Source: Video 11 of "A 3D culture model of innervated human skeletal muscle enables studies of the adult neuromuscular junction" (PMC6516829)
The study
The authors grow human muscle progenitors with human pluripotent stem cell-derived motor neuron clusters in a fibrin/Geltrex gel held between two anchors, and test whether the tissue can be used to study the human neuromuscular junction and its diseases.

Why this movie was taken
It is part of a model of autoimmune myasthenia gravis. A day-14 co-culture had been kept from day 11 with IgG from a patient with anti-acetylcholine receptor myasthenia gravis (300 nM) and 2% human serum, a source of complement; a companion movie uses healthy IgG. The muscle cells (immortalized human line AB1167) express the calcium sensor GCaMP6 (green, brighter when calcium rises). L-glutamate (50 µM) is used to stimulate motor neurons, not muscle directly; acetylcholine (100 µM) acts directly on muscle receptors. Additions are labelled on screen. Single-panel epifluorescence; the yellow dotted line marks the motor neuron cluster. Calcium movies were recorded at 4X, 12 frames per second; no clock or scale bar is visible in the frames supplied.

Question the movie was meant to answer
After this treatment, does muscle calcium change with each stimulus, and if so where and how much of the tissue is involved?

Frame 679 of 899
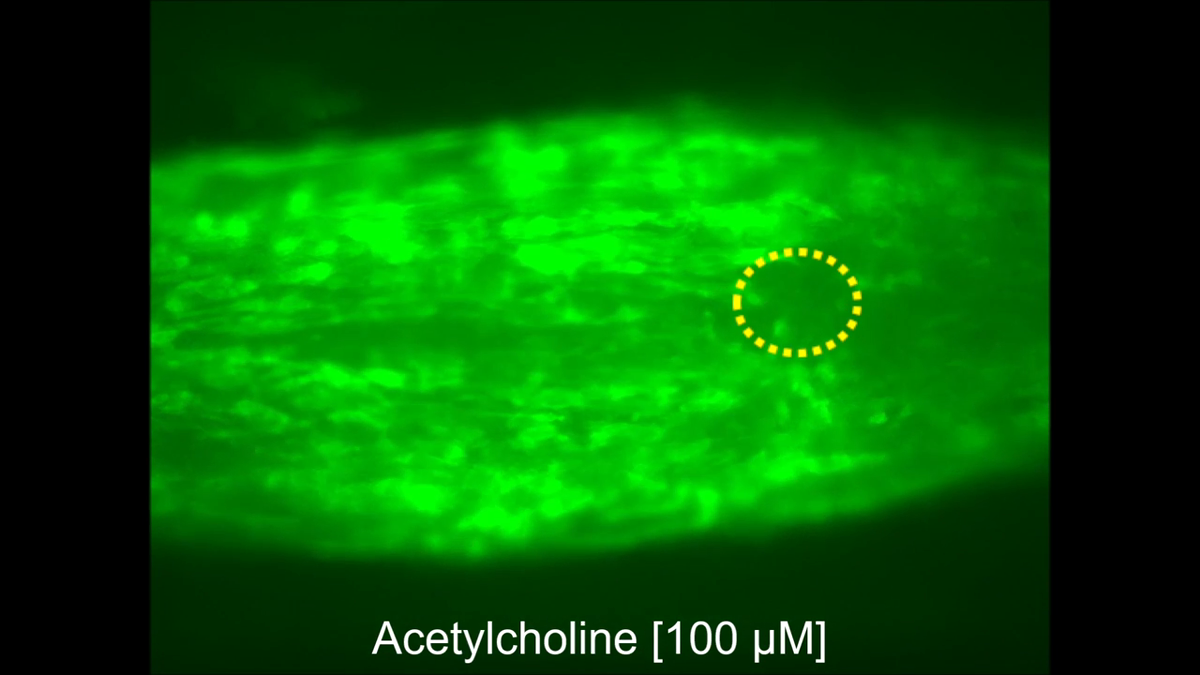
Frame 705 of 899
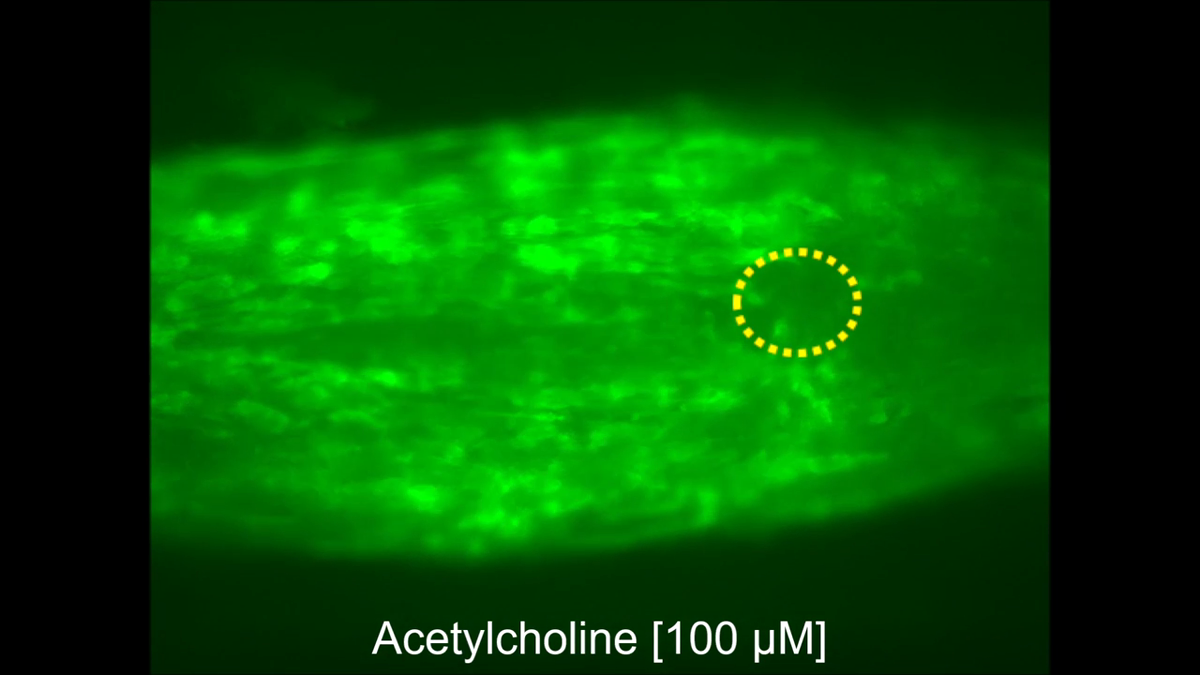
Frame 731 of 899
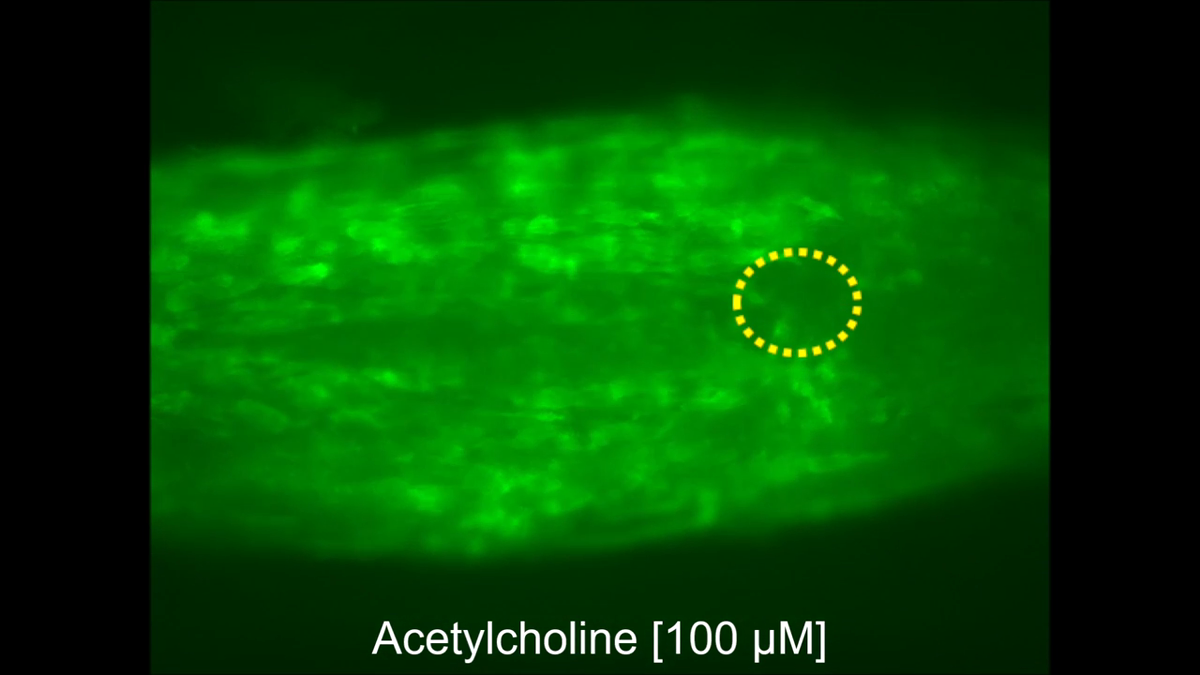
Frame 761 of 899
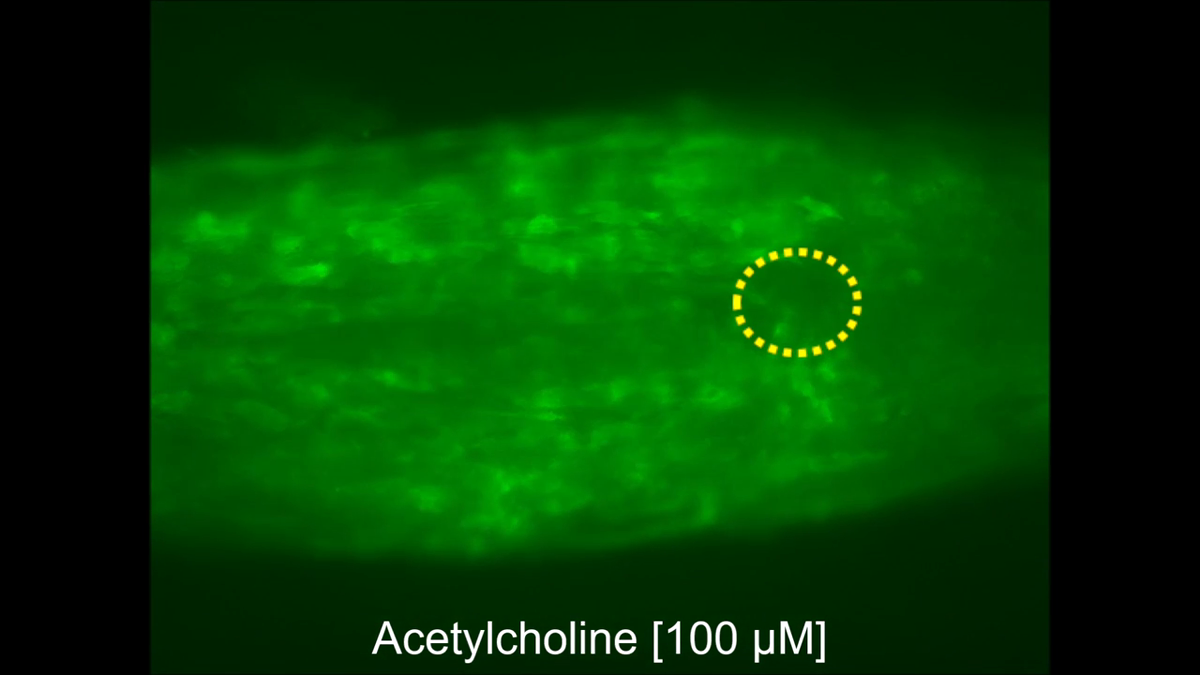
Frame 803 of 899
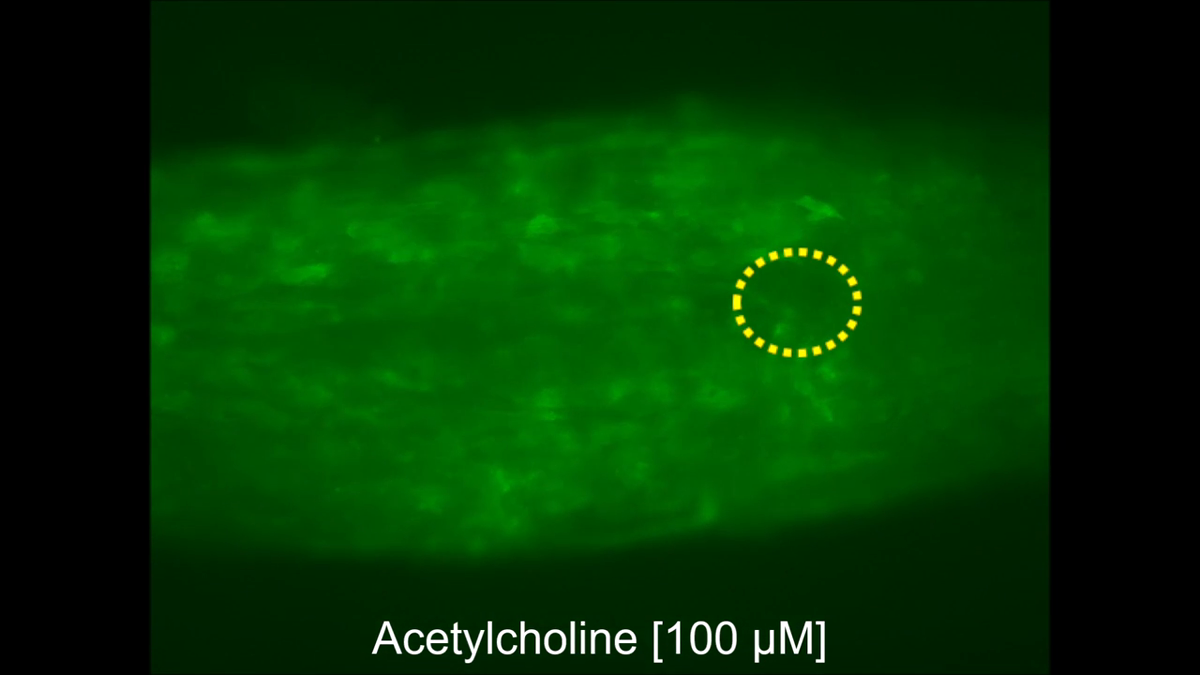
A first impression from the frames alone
Muscle calcium returns almost to rest while acetylcholine stays labelled. Seen: after a peak near frames 625-629, GCaMP6 falls smoothly, is about half gone after roughly 25 recorded images, and has lost about nine tenths of the interior rise by frame 899, with no re-excitation. The earlier comparison found that healthy-IgG tissue stayed mostly bright to the end of its clip. Known: agonist desensitizes receptors, sustained depolarization inactivates sodium channels, and cholinesterase destroys acetylcholine. Inference: if the difference repeats, a smaller receptor reserve may let drive drop below the level that sustains calcium release sooner, so response duration could report antibody damage when peak size does not.

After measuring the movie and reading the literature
Muscle calcium fades under acetylcholine; antibody effect untested
In one muscle tissue treated with a myasthenia patient's antibodies, the calcium signal evoked by acetylcholine fades almost to rest, as it also partly does in untreated tissues of the same paper; it fades fastest here, but with one patient tissue and no shared clock the movies cannot show that the antibodies are the cause.

The tests that would decide the proposed meaning cannot be run: there is one patient tissue and one healthy-IgG tissue, no time stamps, no stable agonist, no second dose and no graded receptor block. What follows is therefore a confirmed observation with an untested cause.

In the patient-IgG tissue, calcium climbs from about frame 555, peaks near 625, halves after 114 movie frames (27 recorded images) and keeps 8-9% at frame 899. The 5142 of 6780 blocks that never saturate give the same curve. The earlier glutamate record is flat, focus jumps come before the peak, and no block re-brightens.

Decline under labelled acetylcholine is not special to patient IgG. It occurs in all five other movies opened and passes half in two, neither treated with IgG: Video 10 keeps 22-29% and Video 6 keeps 26-43%. Rates differ widely, since untreated Video 3 still holds 85%. The source paper plots such a decay in an untreated tissue (Figure 1-figure supplement 3B).

Measurements that favour an antibody effect must be stated. The patient tissue is the fastest of the five measured by block, in movie frames and in images, and the only one to fall below 10%. At the same dose the healthy-IgG tissue keeps 76%, or 60% in unsaturated blocks whose rise is about as large as the patient tissue's. Saturation and peak size therefore do not explain the contrast. The untreated tissues received 10 rather than 100 micromolar acetylcholine and are not matched controls.

Measurements that weaken it: files show about 7, 10, 12 and 20 distinct images per 30 movie frames, despite a stated 12 fps, so speeds cannot be put in seconds. Inside the patient tissue weaker regions last longer, opposite to simple receptor shortage, although that relation changes sign in other movies. Fall time follows rise time there (rho 0.53), hinting at local drug arrival, but this is weak or reversed in the other movies, so I do not generalise it.

The myasthenia figures report responsive area only (Figure 4, Figure 4-figure supplement 1). The nearest later study finds reduced maximum responses after patient sera and notes rapid acetylcholine hydrolysis; its trace figure was not viewed.

Verdict: real decline, of a kind already plotted. Desensitization, electrical inactivation and loss of agonist are inferred candidates. A patient-antibody effect on duration is an unreplicated hint, about one in eight.

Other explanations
(a) Antibody-reduced receptor reserve shortens the response (about 12-15%). For: Video 11 is fastest of the 5 tissues measured per block, and the 1 versus 1 contrast with healthy IgG survives exclusion of saturated blocks. Against or missing: n = 1 patient tissue; no replicate, receptor count or partial-block test; inside Video 11 weaker blocks keep more and last longer (rho of amplitude with width -0.37), opposite to the simple prediction, though that sign varies between movies (-0.67 in Video 10, +0.43 in Video 6 unsaturated, +0.19 in Video 3 unsaturated, -0.17 in Video 12 unsaturated).
(b) Saturation inflates the contrast: part only. 4445 of 6424 Video 12 blocks saturate; removing them lowers the end value from 76% to 60%, still far above 9%.
(c) Different recording or playback rates: cannot be excluded. Against it as the whole cause: Video 11 leads in both movie frames and images. Matching Video 3 by eye to the 1, 2, 3 s stills (frames about 41, 56, 68) suggests near 8 images/s there, not 12.
(d) Unequal drug arrival, dilution or hydrolysis: plausible. In Video 11 the rise and fall times correlate (rho 0.53) and the bottom edge rises and falls first; but the top rim falls early without rising first, and the correlation is weak or reversed elsewhere (0.22 Video 12, 0.04-0.06 Video 6, about 0 Video 3, -0.35 to -0.41 Video 10). Not a general support.
(e) Bleaching, focus, drift: rejected as cause by the flat earlier record and timing.
(f) Sicker or less mature fibres with smaller calcium stores: possible, not separable from (a).

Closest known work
Nearest for the decline: PMC6516829 (source, opened), same system, decay after 10 uM-type ACh stimulation plotted for an untreated tissue; no MG time course.
Nearest for antibody effect: PMC13264364 (Results opened in part), human myotubes after AChR+ MG sera, carbachol: maximal calcium response reduced from 2.3 to 1.6 (n = 3 donors). It differs in 2D culture, 24 h, agonist; traces are in its Figure 4a, which I could not view, so a visible duration difference there is not excluded. It states ACh is rapidly hydrolysed in culture.
PMC12817423 (opened by keyword): MG sera reduce glutamate-evoked calcium transients in a human NMJ chip; no direct-ACh decay in passages seen.
PMC4337710 (opened by keyword): representative ACh calcium trace in untreated human myobundles (Figure 3E, not viewed).
PMC8366537 (abstract only): endplate current declines while ACh stays bound.
Left as new: only an unreplicated hint that the single patient tissue decays faster than the single healthy-IgG tissue.

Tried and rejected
Saturation as the whole cause (contrast survives). Larger healthy peak as the whole cause (unsaturated blocks have similar dF/F0). Bleaching and focus. Movie frames as seconds. Local drug arrival as a general rule (rise-fall correlation does not repeat outside Video 11). Amplitude versus duration as a test of reserve (sign varies between movies). Video 8 as a control: 2D, whole-field mean falls only from 89 to 80, no per-block analysis. My first draft said untreated tissue spans most of the range; withdrawn, because none of the measured tissues is as fast as Video 11.

